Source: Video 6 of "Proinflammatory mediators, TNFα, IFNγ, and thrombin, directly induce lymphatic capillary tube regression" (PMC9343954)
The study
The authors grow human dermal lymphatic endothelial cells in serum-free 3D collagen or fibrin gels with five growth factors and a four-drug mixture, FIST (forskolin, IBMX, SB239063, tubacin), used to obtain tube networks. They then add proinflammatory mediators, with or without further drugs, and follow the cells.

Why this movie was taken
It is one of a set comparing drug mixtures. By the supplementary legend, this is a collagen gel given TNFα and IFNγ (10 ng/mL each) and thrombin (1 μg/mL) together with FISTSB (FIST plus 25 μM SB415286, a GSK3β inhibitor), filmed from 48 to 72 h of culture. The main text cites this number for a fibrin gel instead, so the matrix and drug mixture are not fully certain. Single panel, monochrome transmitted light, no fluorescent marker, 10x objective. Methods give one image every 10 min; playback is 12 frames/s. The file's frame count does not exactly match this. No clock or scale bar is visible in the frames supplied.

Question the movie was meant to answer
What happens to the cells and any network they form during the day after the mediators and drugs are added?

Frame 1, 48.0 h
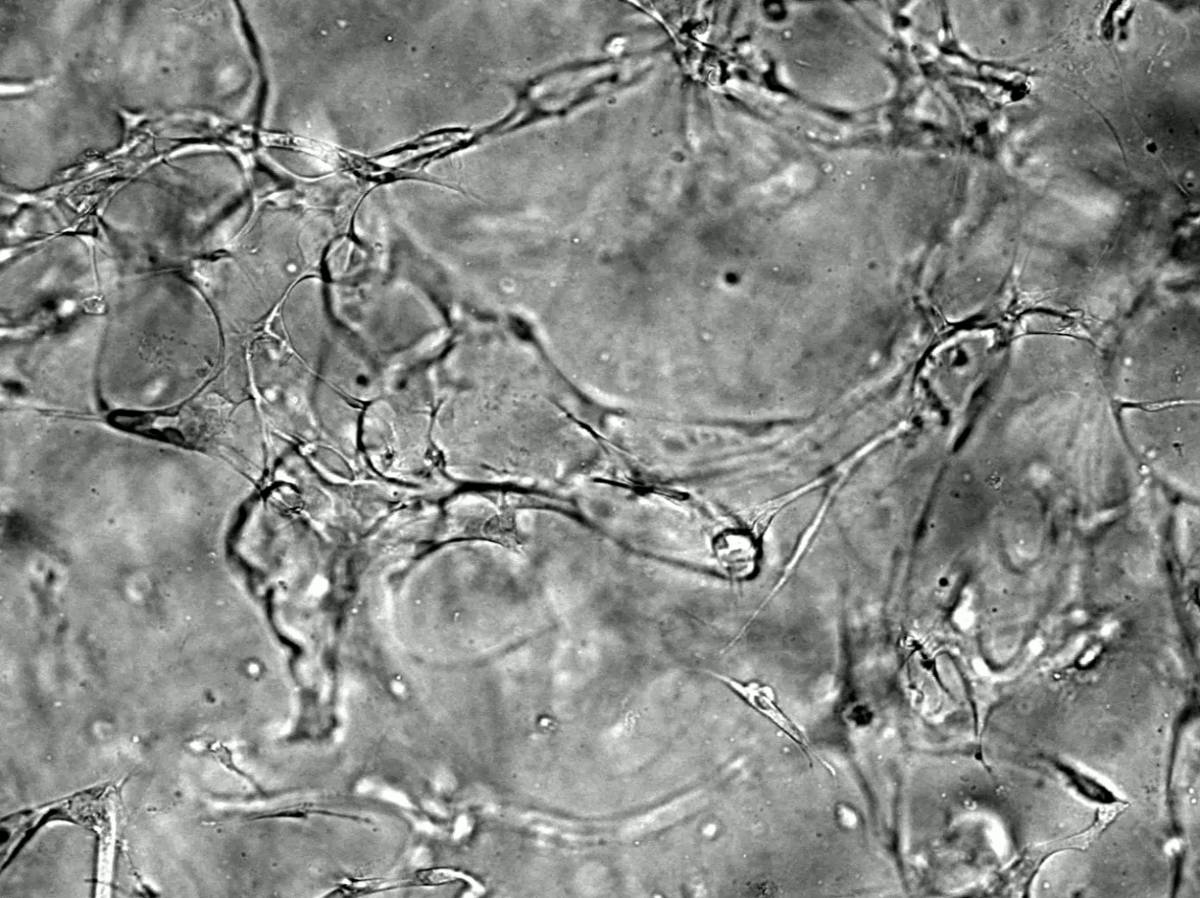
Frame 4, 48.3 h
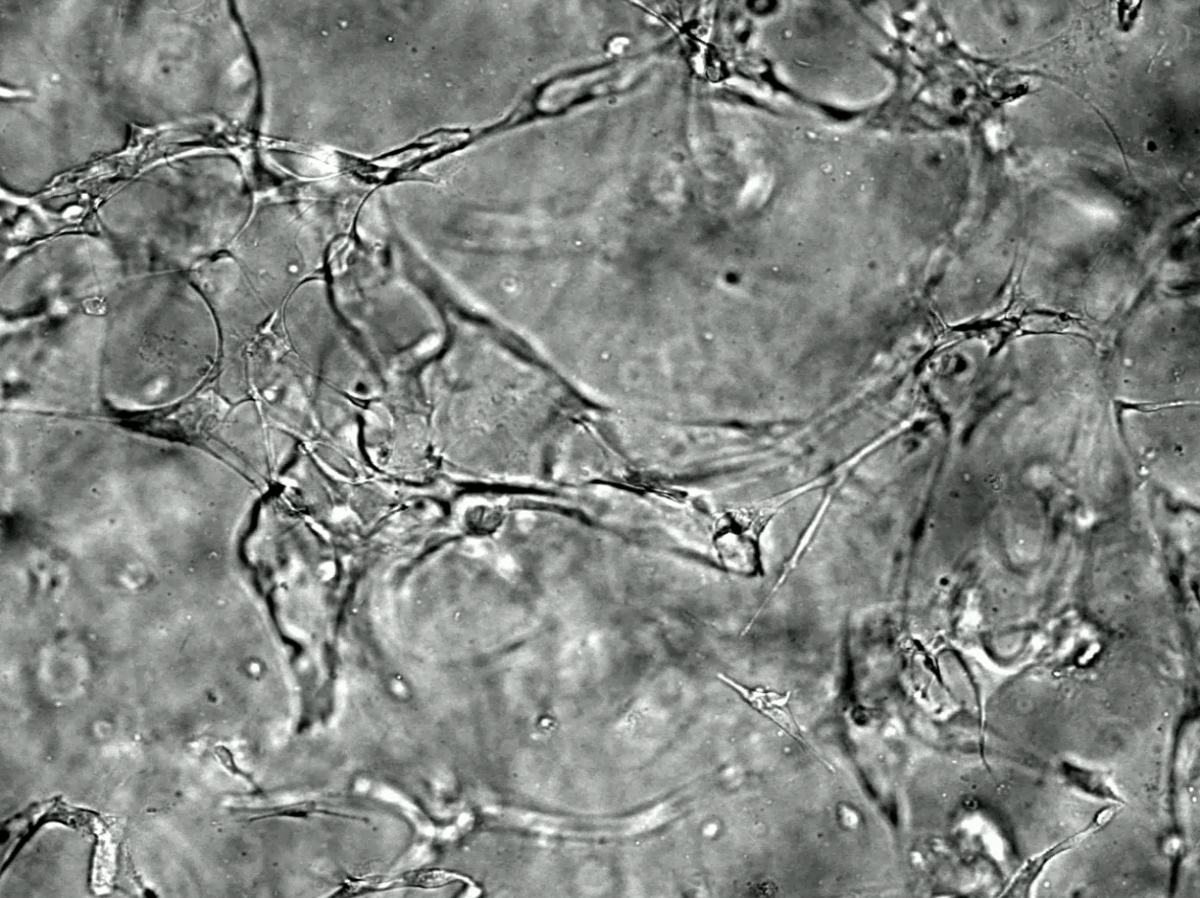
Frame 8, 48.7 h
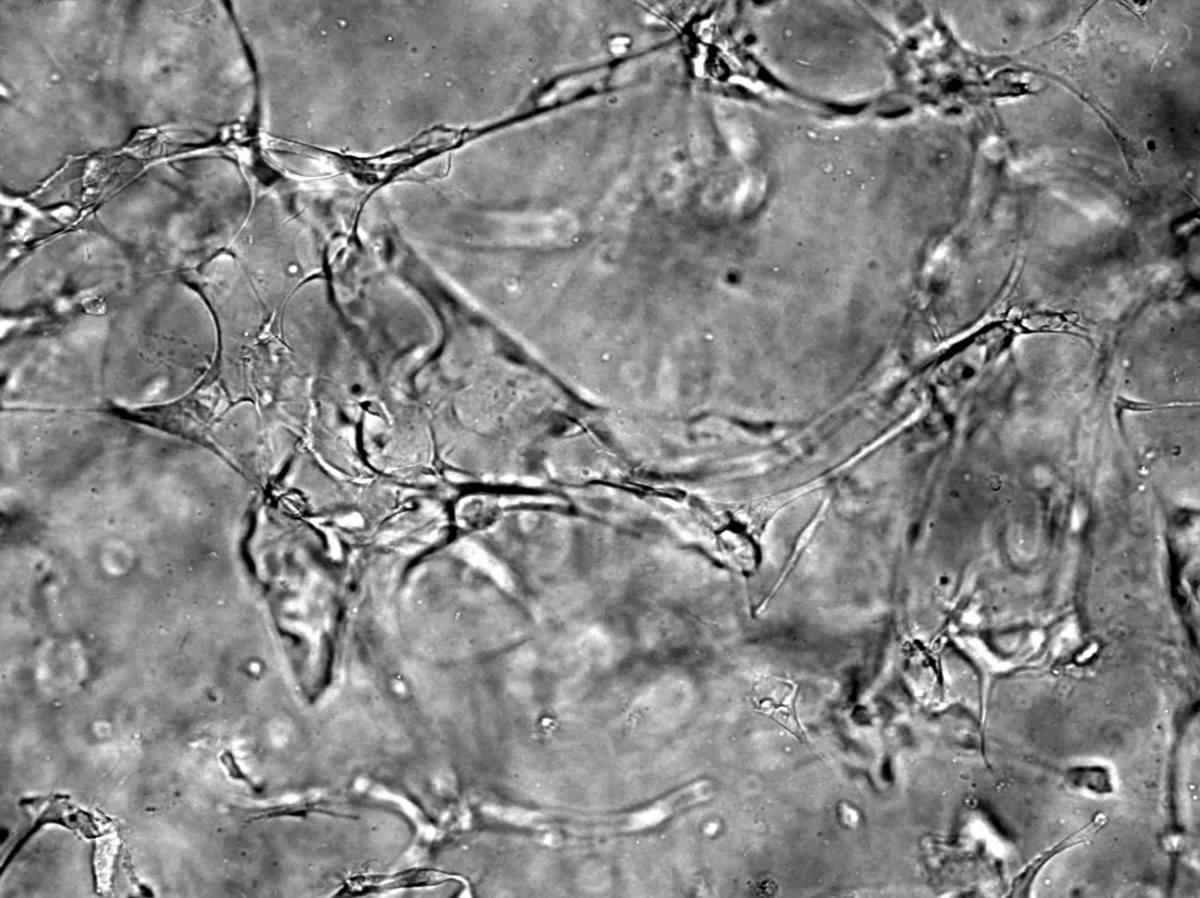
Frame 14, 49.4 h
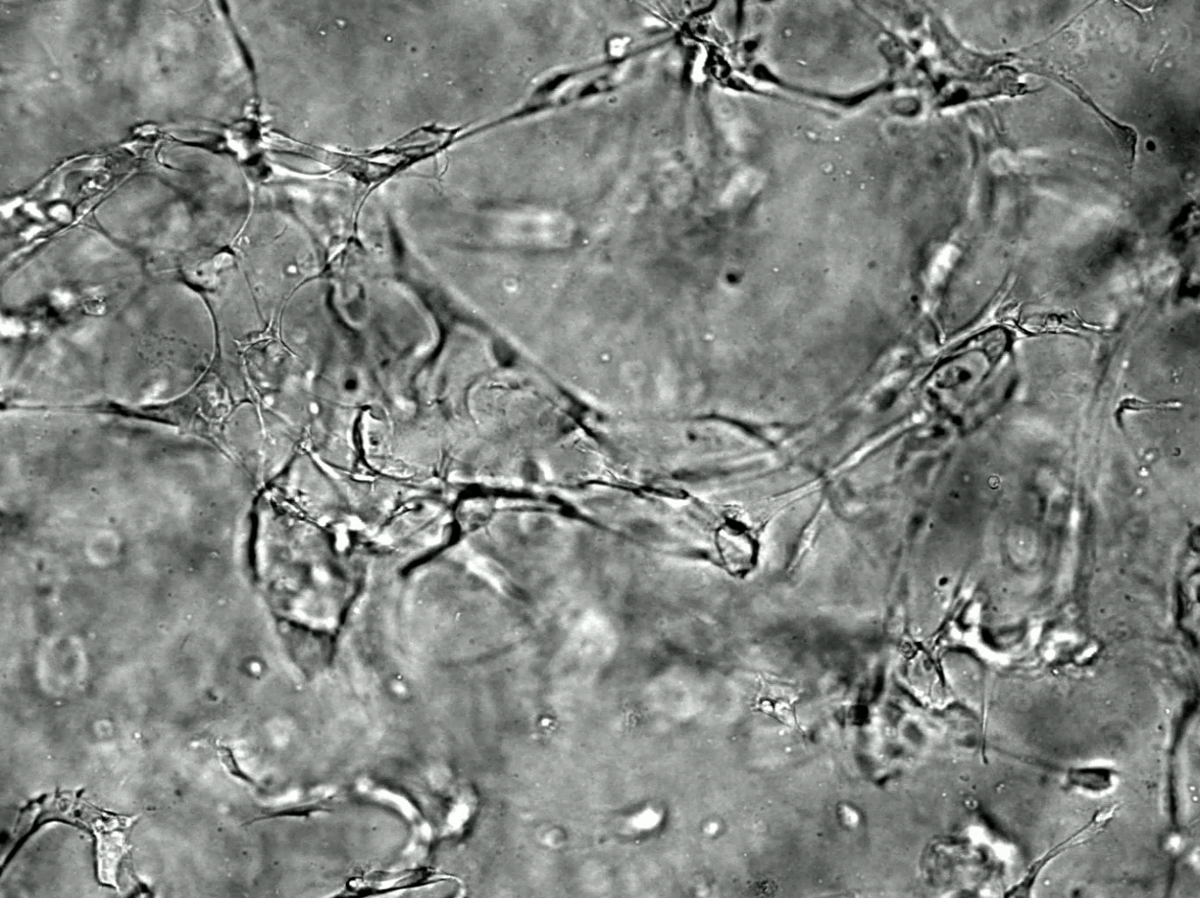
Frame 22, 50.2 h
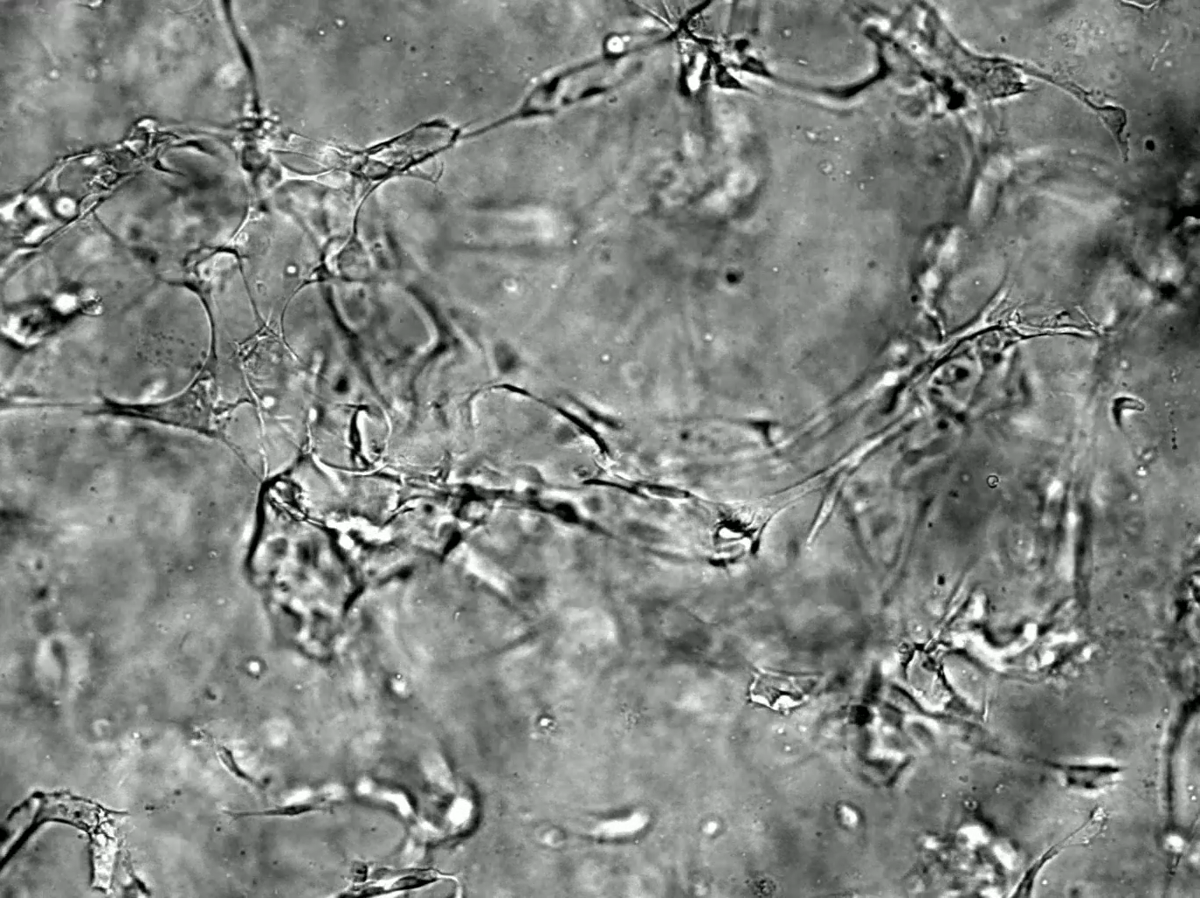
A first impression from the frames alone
The hooked process darkens along a round contour already faintly visible in the gel at 48 h, then shortens back along it. Seen: at 48.0-51 h a faint, nearly circular outline lies in the gel under the central cord. It is still traceable at 53.4-56.2 h. By 57.6 h a dark, sharp hook follows its left and lower side. The hook shortens along the same curve until about 65.7 h, then its foot swings off the curve toward the sac. Known: endothelial cells in collagen can leave tunnels that other cells later reuse. Inference: the contour may be a matrix tunnel or cavity wall that guides extension and retraction. The notes treat the hook only as a process losing its far side. The main alternative is a thin cell sheet or lumen wall that was already there and drifted into focus.

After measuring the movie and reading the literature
Faint ring is probably the strand that later retracts
In one event in one movie, a faint ring seen in the gel at the start lies on nearly the same line as a later dark hook and disappears behind the hook's tip, so it is more likely a thin cell strand that breaks and shortens than an empty tunnel that guides it.

Whether the early ring is a cavity or a cell cannot be tested directly here: there is no label and no z-stack. What follows rests on 1 event in 1 movie.

Lymphatic endothelial networks enclose round cell-free areas, and the paper's stained cultures show strands curving round them. Under the central cord such an area is bounded from the first frame by a faint dark line with a bright inner rim. The line is real: before the hook appears, its contrast on the traced path is -21 to -23, against 0 +/- 8 at random places. The later hook lies on it to a median of 1.5-2.5 px, with single outliers of about 10 px. I ran no random null for this agreement. The reader's observation is confirmed, except that shortening continues to about frame 197 and the base moves off the curve earlier than stated.

The ring does not behave like a lasting tunnel wall. It disappears in order round the curve at 7 of 10 angles, from 57.8 h on the right to 68.8 h at the lower left, and no trace above noise is left behind the tip. Two angles are out of order where a bead, perhaps a severed piece, leaves the circle; one is unusable. The base also moves inward by up to 16 px. A strand that breaks and shortens explains this most simply.

Several measurements speak against a tidy story. Only 6 of 9 angles darken before loss, and not steadily. A speck inside the ring is blurred in frames 119-130 and sharpest in 148-185, in step with the hook, so focus probably adds to the late darkening. The lower-left part of the ring is nearly untraceable in some early windows. Video 5 has an in-focus strand round a similar gel area, but it opened a gap, was spanned again, and then largely vanished at once; the ordered loss is therefore not repeated (0 of 1). A remnant of about a tenth of its contrast stayed there. One as faint would be invisible in the main movie, so a closing or weak channel is not excluded.

Similar borders are seen by eye in all 3 other movies opened, the control included, so no link to the mediators or drugs is claimed.

The paper reports network loss and rescue, not this event. Retraction of disconnected endothelial branches is known (PMC4401640), as are matrix tunnels (PMC9441561). Same structure throughout: about 0.75. Guiding empty tunnel: about 0.06. This is an ordinary finding, with low interest.

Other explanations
1) Empty matrix tunnel or cavity wall that guides the process: about 0.06. For: same line; tunnels are established in related assays (PMC9441561). Against: contrast falls to the local floor (-3 to -14) behind the tip, and no extension into an empty path was seen; the hook also leaves the line. Not excluded: a tunnel that closes at once or is much fainter than the 48 h ring.
2) Same or neighbouring cell border moving through focus, without true breakage: about 0.13. For: blurred early ring; speck A co-varies with late hook contrast. Against: loss in angular order at 7 of 10 angles, bead leaving the circle; early speck sharpness was normal while the ring was faint.
3) Two separate structures that coincide: about 0.05. For: the lower-left gap, single focal plane, no null for agreement. Against: agreement over 85 degrees.
4) Static optical or compression artefact: about 0.01; it vanishes progressively.
Compatible overlay, not a rival: the strand lies in a channel it made. Not testable here.

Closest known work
Nearest opened: PMC4401640, vessel regression in mouse retina and zebrafish as stenosis, endothelial retraction and resolution that leaves empty basement membrane. Same: a branch disconnects and cells retract. Differs: labelled blood vessels in vivo; here 1 unlabelled strand in a gel and no sleeve seen.
PMC9441561 (opened): review; matrix-free guidance tunnels made by endothelial tubes through MT1-MMP, later used for movement. Basis of the tunnel idea; no tunnel is shown here.
PMC6946139 (opened): endothelial protrusions retracting in collagen with matrix displacement. Differs: no ring.
PMC6863948 (opened): empty sleeves after regression, mainly not reused; in vivo cornea.
PMC4401649, PMC3795766 (search results only): vessel pruning by cell rearrangement.
Left as new: only the description of this one ring; no new principle.

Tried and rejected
Drift and duplicates: do not change order. Focus: rejected as the sole cause, kept as a contributor to late darkening. Random-position null: ring is real. Trace after retraction: none above noise; Video 5 shows that a strong strand is detected by this kind of measure, while a remnant at about a tenth of it would be below noise in the main movie, so only a wall as visible as the 48 h ring is excluded. Whole-path score for late frames: not used, since 164-175 still scored -20.4 from the surviving left part. The 180-degree reading: not used. Earlier wording that Video 5 repeated the retraction along the curve is withdrawn. Not run: random null for hook-ring agreement, nulls for the Video 5 remnant, measurement of Videos 4 and 7.

